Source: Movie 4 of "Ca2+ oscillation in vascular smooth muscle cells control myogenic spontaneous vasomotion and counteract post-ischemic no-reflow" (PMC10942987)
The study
The authors use a mouse model of transient stroke, and cultured cells, to ask how vascular smooth muscle cells behave before and after ischemia, and what contacts between mitochondria and endoplasmic reticulum (ER) have to do with their calcium.

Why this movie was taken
It is the cell culture test of the ME-Linker, a synthetic protein that tethers mitochondria to ER. Primary smooth muscle cells from the pia of newborn SMACreER:Ai14 mice received AAV-control or AAV-ME-Linker about 2 days earlier. CCCP is an uncoupler that removes mitochondrial membrane potential. Green is YTnC2, a genetically encoded calcium indicator used for cytosolic calcium. Widefield microscope, 60x objective. Four panels: top AAV-Control, bottom AAV-ME-Linker; left before CCCP, right with CCCP. Left and right appear to be the same fields, recorded separately and played together. One frame per second; printed clock 1 to 120 s. It is not stated whether the clock counts from CCCP addition. CCCP dose not given; no scale bar.

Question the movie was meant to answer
How does the calcium signal behave over time before and with CCCP, and does it differ between control and ME-Linker cells?

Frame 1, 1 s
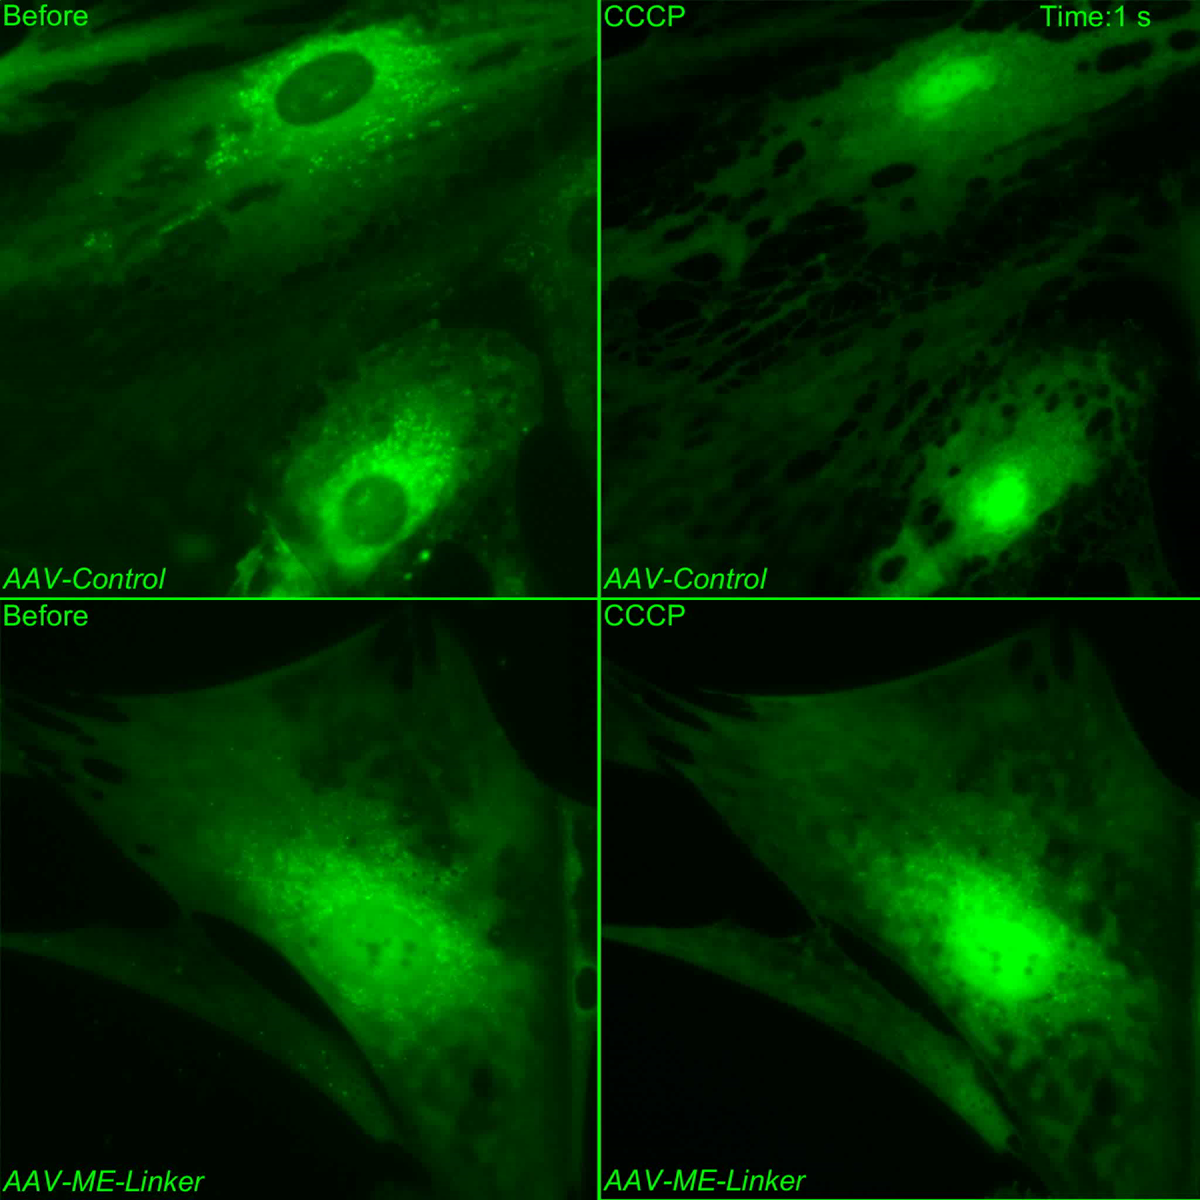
These are cultured pial vascular smooth muscle cells, in which cytosolic calcium drives contraction. The ER stores calcium and releases it through IP3 and ryanodine receptors, pumps return it to the ER or expel it, and mitochondria near release sites take some up, drawn in by their membrane potential. CCCP collapses that potential, which stops this uptake, can release stored calcium and cuts ATP for the pumps. The ME-Linker holds mitochondria against the ER, so the test is whether tighter contacts change how cells handle this insult.

Before CCCP, the control cells are spread, with YTnC2 signal granular around the nucleus and a dimmer nucleus. The granules are probably indicator in or around organelles. The ME-Linker cell is also spread, but its nucleus is already about as bright as its surroundings.

With CCCP, the control cells are already altered at 1 s: the nuclear region is brightest, and the cytoplasm is riddled with holes and thinned to strands, suggesting vacuoles, retraction or both. The ME-Linker cell keeps its outline while its nuclear region brightens. Calcium entering the nucleus could explain this, but so could indicator redistribution, cell thickening or CCCP's pH effect. Such remodelling probably took longer than a second, so the initial response was likely missed.

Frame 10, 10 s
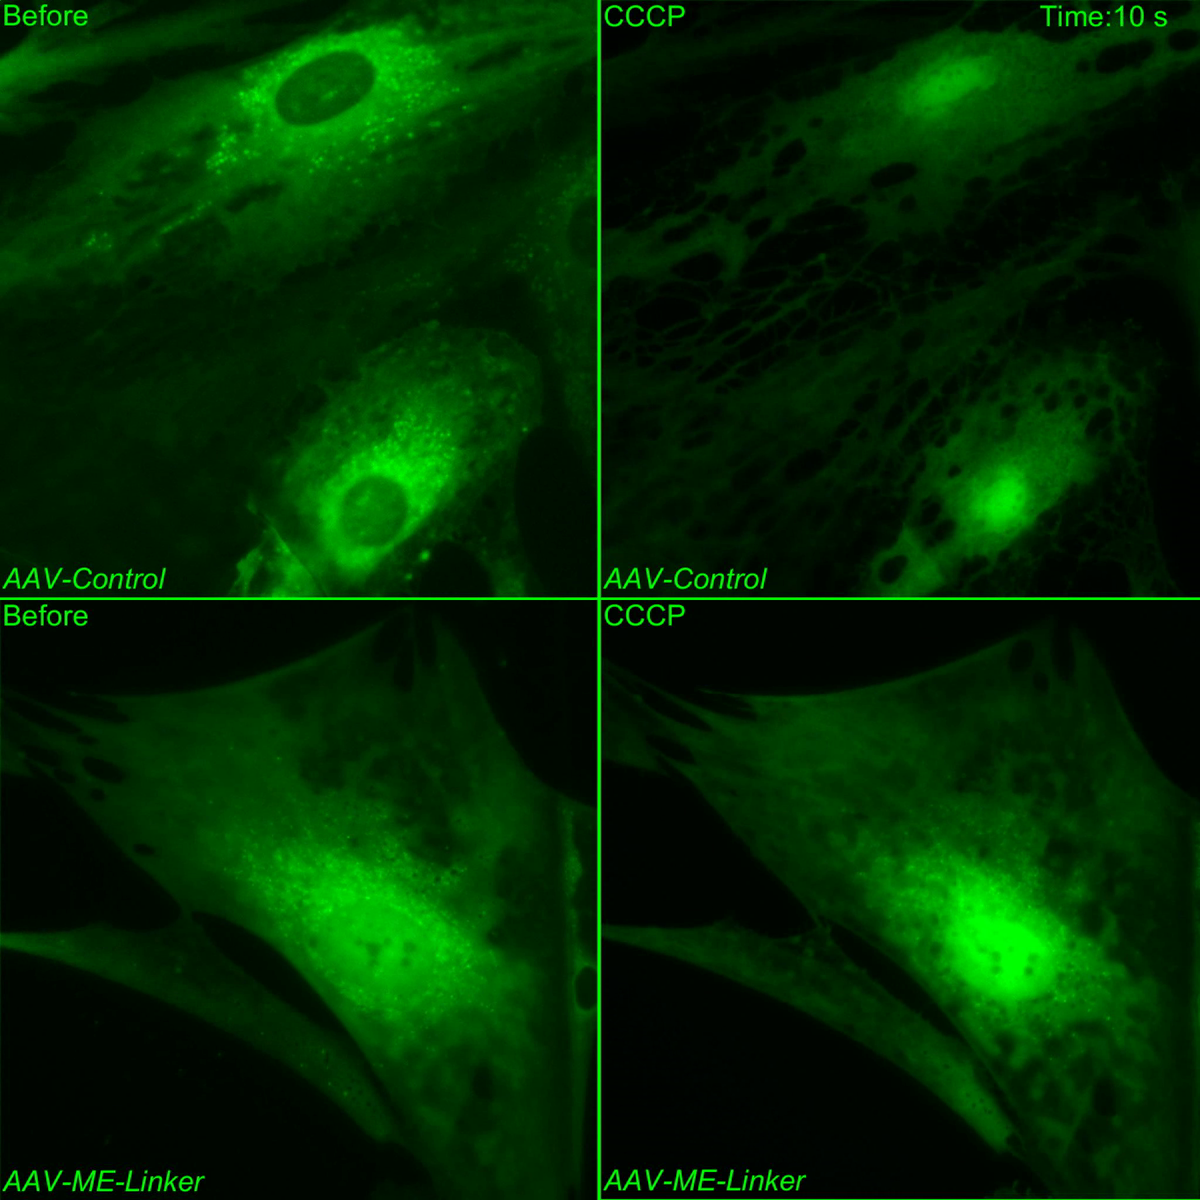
Before CCCP, cells in both cultures fire brief local calcium transients. In the ME-Linker culture, YTnC2 in the tip of a slender cell's process more than doubles between 4 and 6 s and fades over about 6 s while the rest of the cell changes little. In the control culture, a spot near one end of the upper cell flashes for about a second at 8 s. The fast rises and slower falls fit a burst of ER release or membrane entry followed by pumping; the frames cannot say which source.

With CCCP, the control cells fire nothing visible and lose about a quarter of their signal by 10 s. Nucleus and cytoplasm of both cells lose the same fraction, around holes that do not move, so reshaping does not explain it. Cytosolic calcium may be falling from an earlier rise, but indicator bleaching, acid quenching by CCCP or leakage would also lower the signal. The untreated control cells keep almost all of theirs, which argues against bleaching alone if illumination was equal.

The CCCP-treated ME-Linker cell keeps its shape and loses only about 5% of its unclipped cytoplasmic signal. Calcium may stay raised for longer there, but one cell cannot establish a difference in calcium handling.

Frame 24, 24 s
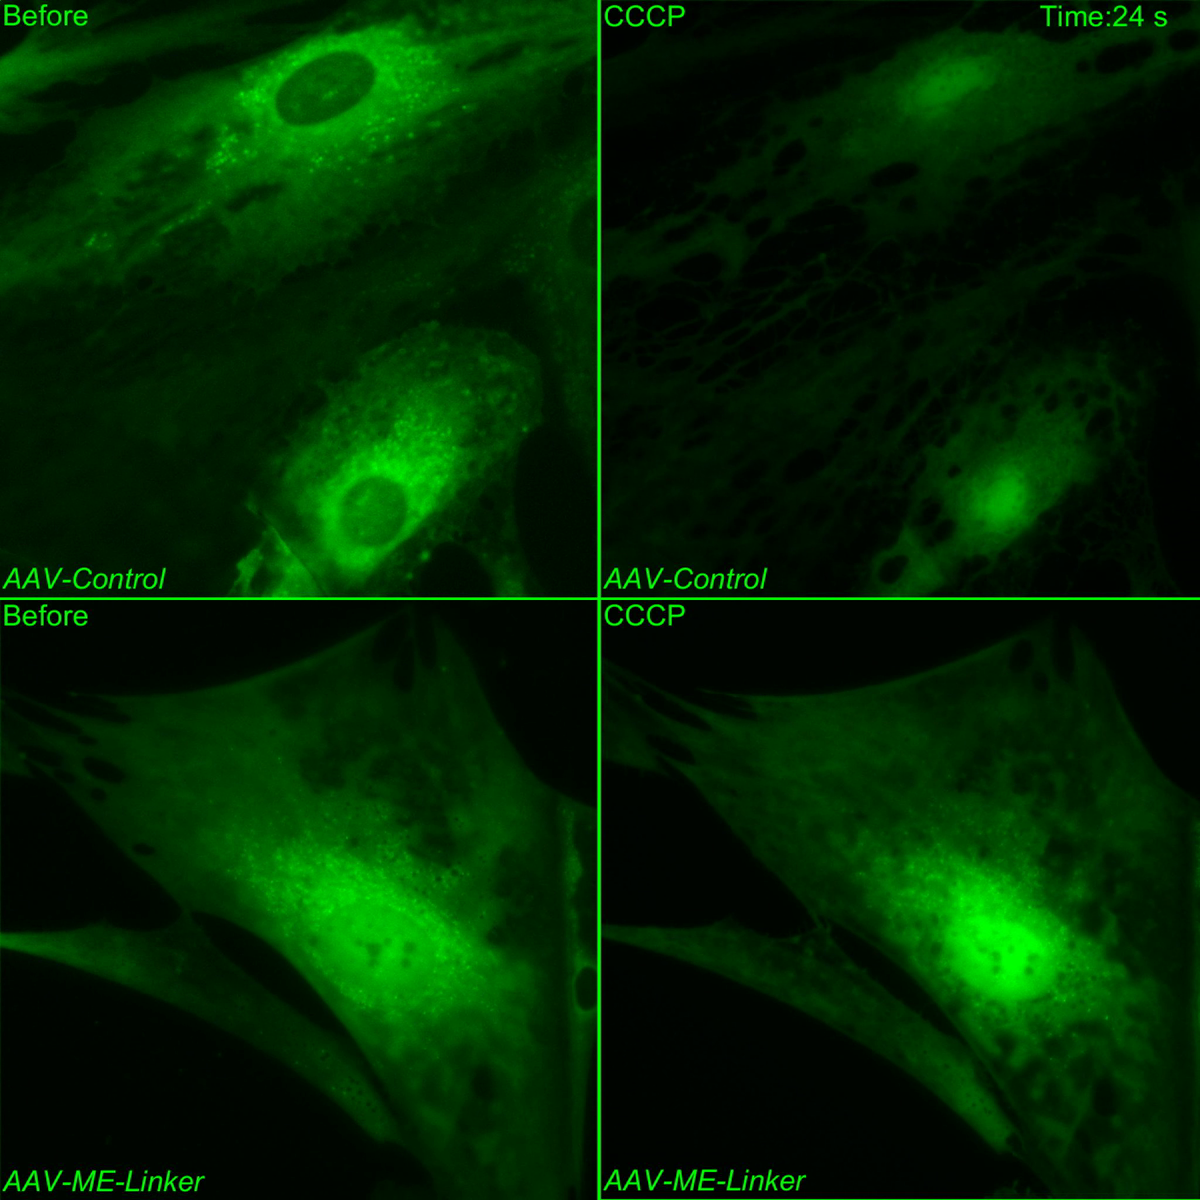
Before CCCP, the slender cell in the ME-Linker culture fires a second, larger calcium transient from the same process tip as at 6 s, so the site recovers within about 13 s. YTnC2 in the tip rises more than threefold between 18 and 19 s, halves in about 4 s and fades in the seconds after. YTnC2 itself releases calcium with a half-time of about 1 s (PMC10626279), so the decay mostly reflects the cell removing calcium. The control culture is active too: a patch at the upper cell's margin flashes for about a second at 15 s and again at 20 s, and thin cells alongside flicker every few seconds.

With CCCP, the slender process shows no such flash. The control cells fall to a little over half of their starting signal, nucleus and cytoplasm in step, with their holes fixed in place. Such a uniform loss fits bleaching or quenching at least as well as calcium clearance.

The main CCCP-treated ME-Linker cell dims by about a tenth in all. The cytoplasm beside its free edge fades faster than the rest between about 14 and 24 s, perhaps the tail of a small local calcium rise.

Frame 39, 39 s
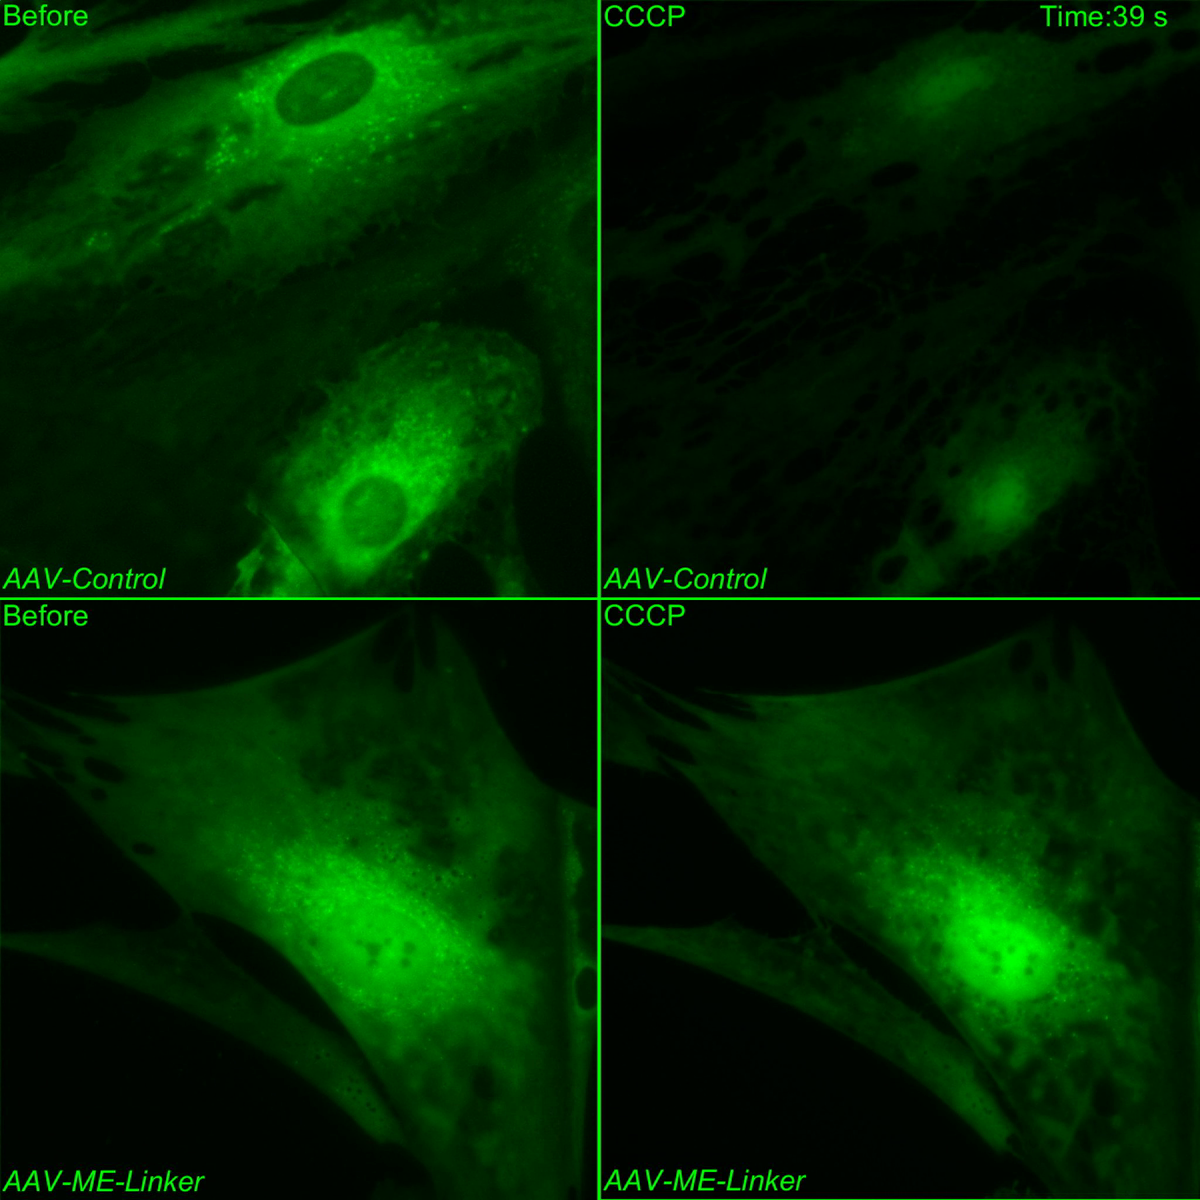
The CCCP-treated ME-Linker cell begins a weak, slow calcium rise at its free edge. From about 28 s, YTnC2 there climbs by roughly 15% relative to the rest of its cytoplasm by 39 s and spreads a short way inward, while the edge stays put. The uncoupler therefore has not abolished local calcium signaling in this cell. The rise takes about 10 s where the untreated slender cell took 1 s, so release or entry here is weak, drawn out, or both. The rest of the cell keeps dimming slowly.

The untreated cells keep firing. The tapering end of the upper control cell more than doubles its signal at 36 s and is mostly back within 2 to 3 s, and the main ME-Linker cell flashes locally near its lower end for about a second at 38 s.

The CCCP-treated control cells lose another quarter, smoothly and without any new rise. Nucleus and cytoplasm of both cells fall by the same fraction, as does the faint haze between them. Calcium clearance would have to run at one rate everywhere to do this; bleaching or quenching does so naturally. The unchanged contrast between nucleus and cytoplasm probably reflects cell thickness or indicator distribution, since calcium usually equilibrates through nuclear pores within seconds.

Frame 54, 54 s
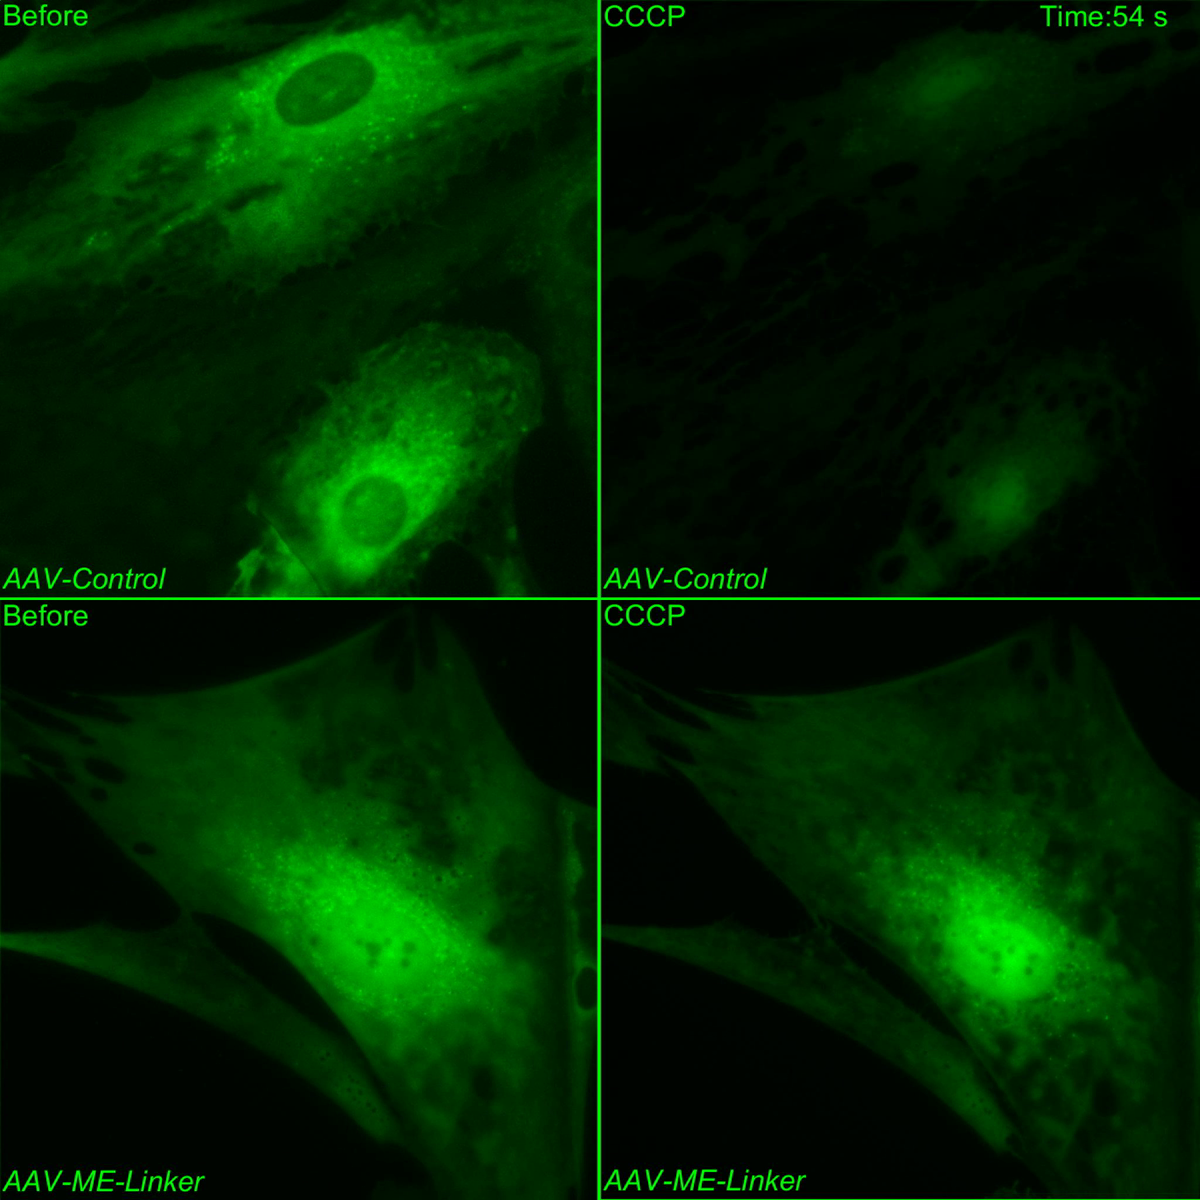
The untreated control cell releases or admits calcium at several separate sites. YTnC2 rises at one end of the upper cell between 40 and 46 s and at its opposite, tapering end at 45 to 46 s; then, from 53 s, a patch beside the nucleus brightens by more than half. The outline stays put, so these are local calcium rises rather than movement. They could come from clustered ER release channels or membrane entry, and their confinement suggests that buffers and pumps limit spread. In the ME-Linker culture the untreated slender cell's tip fires again, building from 49 s to a peak at 52 to 53 s.

The CCCP-treated ME-Linker cell ends its weak edge rise: the signal there stays up until about 49 s and is back in line with the rest of the cytoplasm by 54 s. The whole cell has now lost roughly a fifth of its signal.

The CCCP-treated control cells show no local events, only further smooth dimming by about a fifth. A transient as strong as the patch beside the untreated nucleus would still stand out. In heart muscle cells, a high dose of a related uncoupler stops calcium waves partly through ATP loss (PMC3857829); failing ATP or depleted stores could do the same here.

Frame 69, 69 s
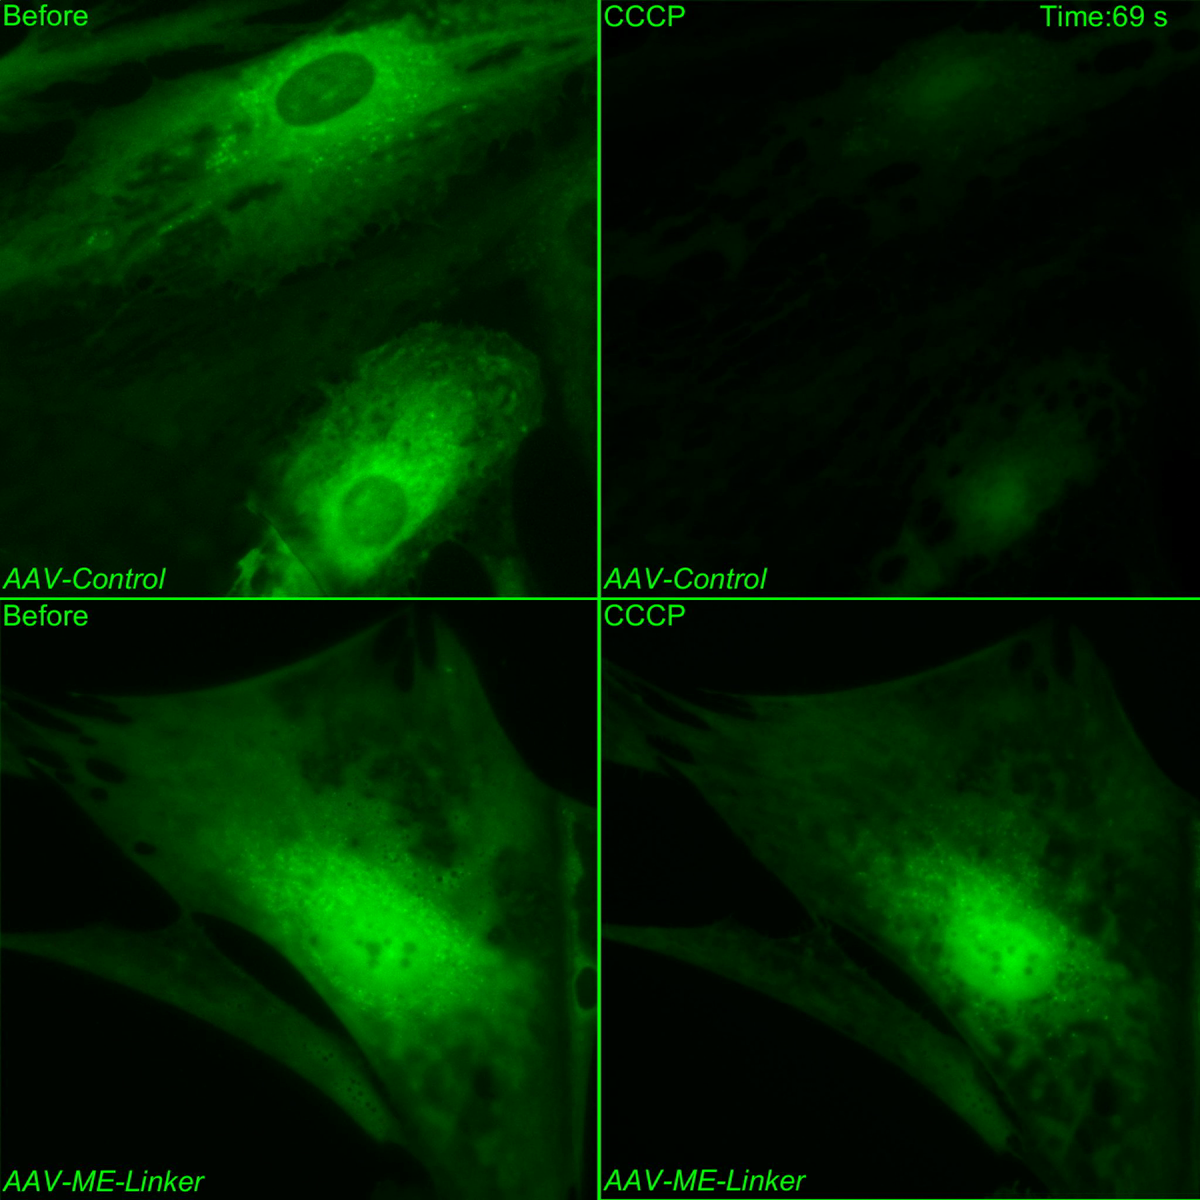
The untreated control cell clears its local calcium rise. The YTnC2 patch beside the upper cell's nucleus peaks at 55 to 56 s, is clearly weaker by 57 s and is back to its surroundings by about 61 s, while outline and nucleus stay as they were. ER and plasma membrane pumps, perhaps with mitochondrial help, probably do this. The tapering end of the same cell or a neighbour overlying it fires again at 62 s, and the lower control cell brightens weakly beside its nucleus at 59 s.

In the untreated ME-Linker culture, activity moves to new places: the middle of the slender cell flashes at 66 s, away from its tip, and from 68 s a corner of the main cell begins a slower rise of about 40% that is still up at 69 s. Both cultures thus contain several active sites and working clearance before CCCP.

The CCCP-treated control cells only fade further, by about another fifth, without local flashes. A decline that slows as signal runs down fits clearance toward rest, but bleaching follows the same course. The CCCP-treated ME-Linker cell shows no new transient and has lost about a quarter of its starting signal, so it is holding its signal better than control, not fully.

